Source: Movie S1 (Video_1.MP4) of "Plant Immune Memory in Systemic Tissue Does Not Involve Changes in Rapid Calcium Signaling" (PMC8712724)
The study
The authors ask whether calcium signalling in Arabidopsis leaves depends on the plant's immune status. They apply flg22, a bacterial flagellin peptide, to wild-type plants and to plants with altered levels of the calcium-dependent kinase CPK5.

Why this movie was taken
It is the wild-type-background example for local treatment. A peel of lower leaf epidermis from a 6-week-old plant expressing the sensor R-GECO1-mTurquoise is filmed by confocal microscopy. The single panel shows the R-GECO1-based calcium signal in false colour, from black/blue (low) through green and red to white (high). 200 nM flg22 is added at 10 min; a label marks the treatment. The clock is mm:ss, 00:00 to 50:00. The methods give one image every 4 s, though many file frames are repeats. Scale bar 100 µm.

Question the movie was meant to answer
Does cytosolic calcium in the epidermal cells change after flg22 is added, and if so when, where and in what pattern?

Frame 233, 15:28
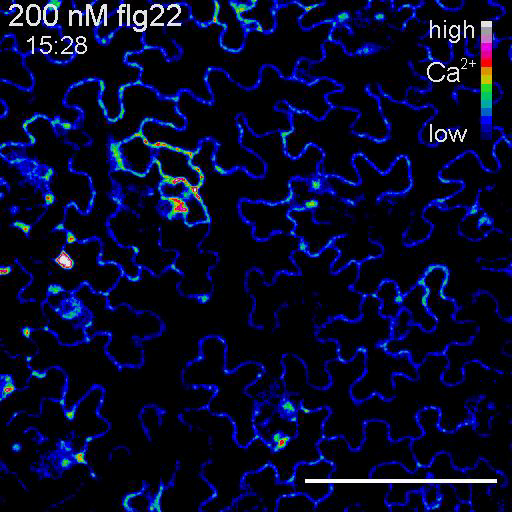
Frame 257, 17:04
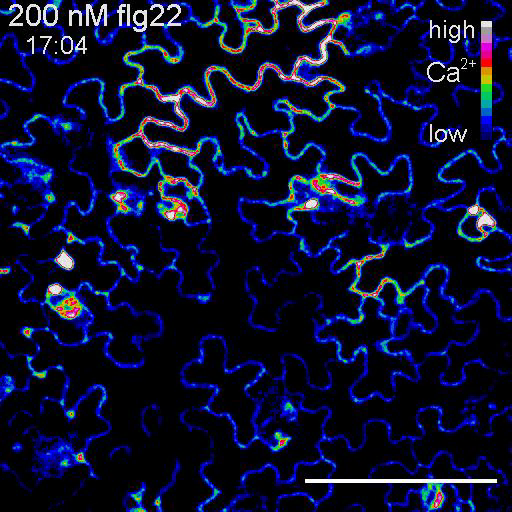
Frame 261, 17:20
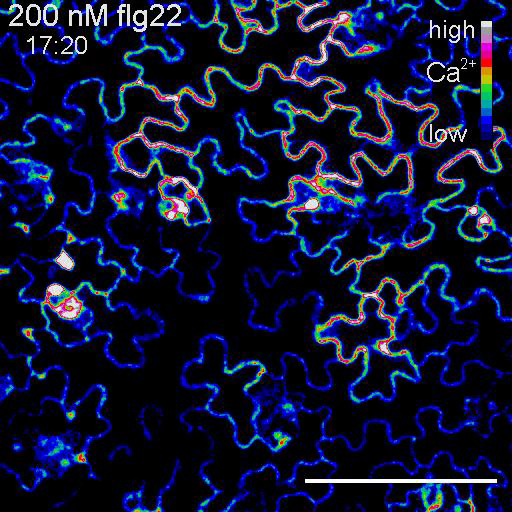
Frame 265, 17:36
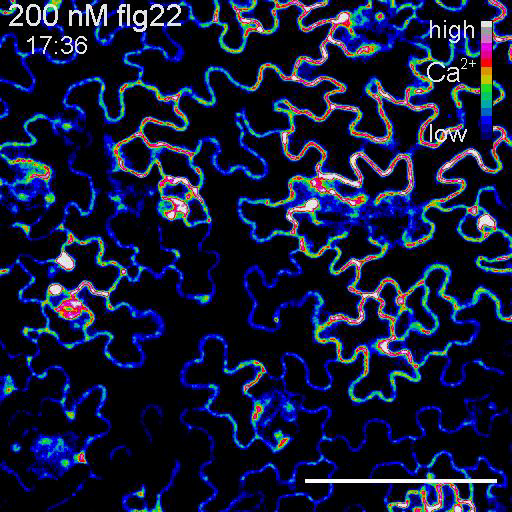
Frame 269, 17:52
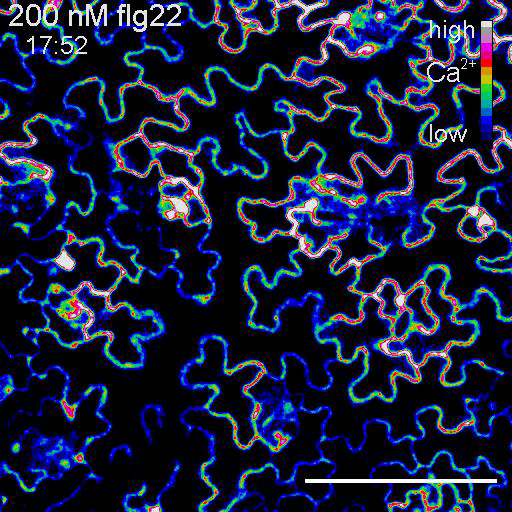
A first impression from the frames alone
The first sustained stomatal rise spreads only locally and eases; a later round from the same area coincides with sheet-wide recruitment. Seen: small cells at this site jump after 14:16. Adjoining borders are high by 15:28 but visibly lower by 15:44, and the rest of the sheet stays quiet. By 17:04 to 17:20 the same borders are high again and rises spread widely from several foci. Inference: a local trigger was not enough at 15:28, and the tissue became permissive only one to two minutes later. Accumulating FLS2 signalling, apoplastic ROS or channel phosphorylation could lower the threshold. Alternatively, peptide was still arriving elsewhere, or the first rise was background firing. An abortive spread followed by a successful one from the same place would separate trigger from excitability, which a sheet average would hide.

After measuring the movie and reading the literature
Early calcium flare did not visibly launch wave
In one leaf peel, the cells around one stomatal pore brightened and partly dimmed before the calcium response to a bacterial peptide swept the sheet, but that sweep began at other places and reached this spot's own small cells late, so it is not a failed and then successful start from the same place.

What cannot be tested comes first. No mock, fls2 or rbohD movie and no peptide tracer is available, and the event is one site in one peel. Cause is therefore inferred throughout.

Leaf cells answer the bacterial peptide flg22 with a calcium rise. The reader saw a small rise around one stoma that seemed to fail, then a second round from the same area that took the whole sheet, and proposed that the tissue had become excitable in between.

The first half is real. Small cells beside a presumed guard cell jump at 14:24; neighbouring borders peak at 15:36, when 12 of 14 near segments but 8 of 422 distant ones are active. The borders then ease, one of them only partly. The presumed guard cell stays near the display ceiling. Drift and repeated frames do not explain this.

The second half is not as described. The right-hand stoma starts at 16:08, and top-edge and middle foci at about 16:32. The first site's loop and right border come late: they trail the pavement border above in 7 of 7 onset criteria. I cannot order the border touching the site against that pavement border, so a small local contribution remains possible. Even so, the comparison the idea needs, one trigger with two outcomes, is lost.

Was the first rise chance flicker? It is larger than 60 of 60 baseline events. But the baseline is 7 minutes, a similar smaller event occurred just above the site before flg22, and the presumed guard cell also rose then. An early flg22 response is favoured, not shown.

One measurement runs the reader's way. Neighbours joined sooner at later-starting sites: within 80 s, 8 of 25 and 2 of 21 segments at the two earliest sites, against 15 of 15, 21 of 21 and 16 of 16 later; Movie 2 gives 6 of 29, 16 of 17 and 21 of 21. Rising excitability predicts this. So do peptide arrival and neighbours recruited by other foci, and the sites were picked after viewing.

In the CPK5-overexpressing movie, stomatal areas also start singly before the sheet, but no border rise eases before the wave (0 of 1).

The authors report asynchronous responses, a lag of 9.2 ± 5.8 min (n = 36) and suspect poor peptide access; they also argue for CPK5- and RBOHD-dependent spread. Variable firing of guard and epidermal cells is known. Figures 1, 2, S3, S4 and S6 do not isolate this event. I judge it a new example of known asynchronous onset, of modest interest.

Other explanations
(1) Rising excitability after an abortive first spread (the reader's idea), about 0.15. For: the quiet sheet at 15:36 and faster neighbour recruitment at later sites in both movies. Against: the 'same trigger, two outcomes' comparison fails, since the site's own small cells trail the second round (7 of 7) and other foci precede it; the presumed guard cell stayed high for about 70 s without recruiting the sheet. Needs timed local triggers; not runnable.
(2) Spontaneous or peel-related firing, about 0.15. For: 60 pre-flg22 events at 3-10 min, one in the pavement cell just above (10 segments, 112 s, 4:08), and the presumed guard cell reaching 12.8 before flg22. Against: the later event (18 segments, 136 s) is larger than 60 of 60 baseline events at that threshold, and is the largest at all three thresholds tried. Only 7 min of baseline in one peel; no mock.
(3) Display, focus or splice artefact, about 0.03. Drift and repeated kept frames were excluded. Near-saturation makes guard-cell amplitudes lower bounds, and the movie appears to show R-GECO1 intensity, not ratio, so a small optical change is not fully excluded.
(4) Delayed relay from this site as the main driver, about 0.02: top-edge, middle and right foci precede or tie with the nearest pavement border, but a minor contribution through border A is open.

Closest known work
Nearest: PMC8712724 (opened, source). Same movie; asynchronous, locally variable onset and local waves are reported. Left over: the single local event and the order of foci in this peel.
PMC12412779 (opened, passages): models Keinath et al. 2015 flg22 traces; guard and epidermal cells vary and averages blend asynchronous cells. Differs: no spatial spread in the passages read.
PMC12241493 (opened, passages): calcium spikes in 11.11% of untreated (n = 18) and 68.18% of flg22-treated (n = 22) wild-type guard cells in peels. Same: firing with and without peptide. Differs: no neighbours.
PMC13150291 (opened, passages): commentary on spontaneous guard-cell oscillations. Differs: no flg22 in the passages read.
PMC8904797 (abstract opening only, not opened): calcium waves spreading from touched trichomes. Keinath 2015 and Thor & Peiter 2014 not opened; known through citations.

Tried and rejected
Onset map: segments 25-80 px from the first site have median onset 17.7-17.9 min, later than around the right, middle and top-edge foci, so the sheet wave does not radiate from it.
Onset order by several thresholds: firm for the loop and right border; not firm for A against C, so my earlier wording that the wave simply entered from above was narrowed.
Neighbour-recruitment delay by site: came out in the direction of the reader's idea, but confounded.
Baseline event null: first 3 min excluded for settling; the 14:00 event exceeds all later baseline events at three thresholds.
A rise-then-fall scan in Movie 2 gave 30 segments; the ten listed fall at 12:00-13:44, during its own recruitment, so none was counted as a pre-wave repeat. Movie 3 is too coarse.

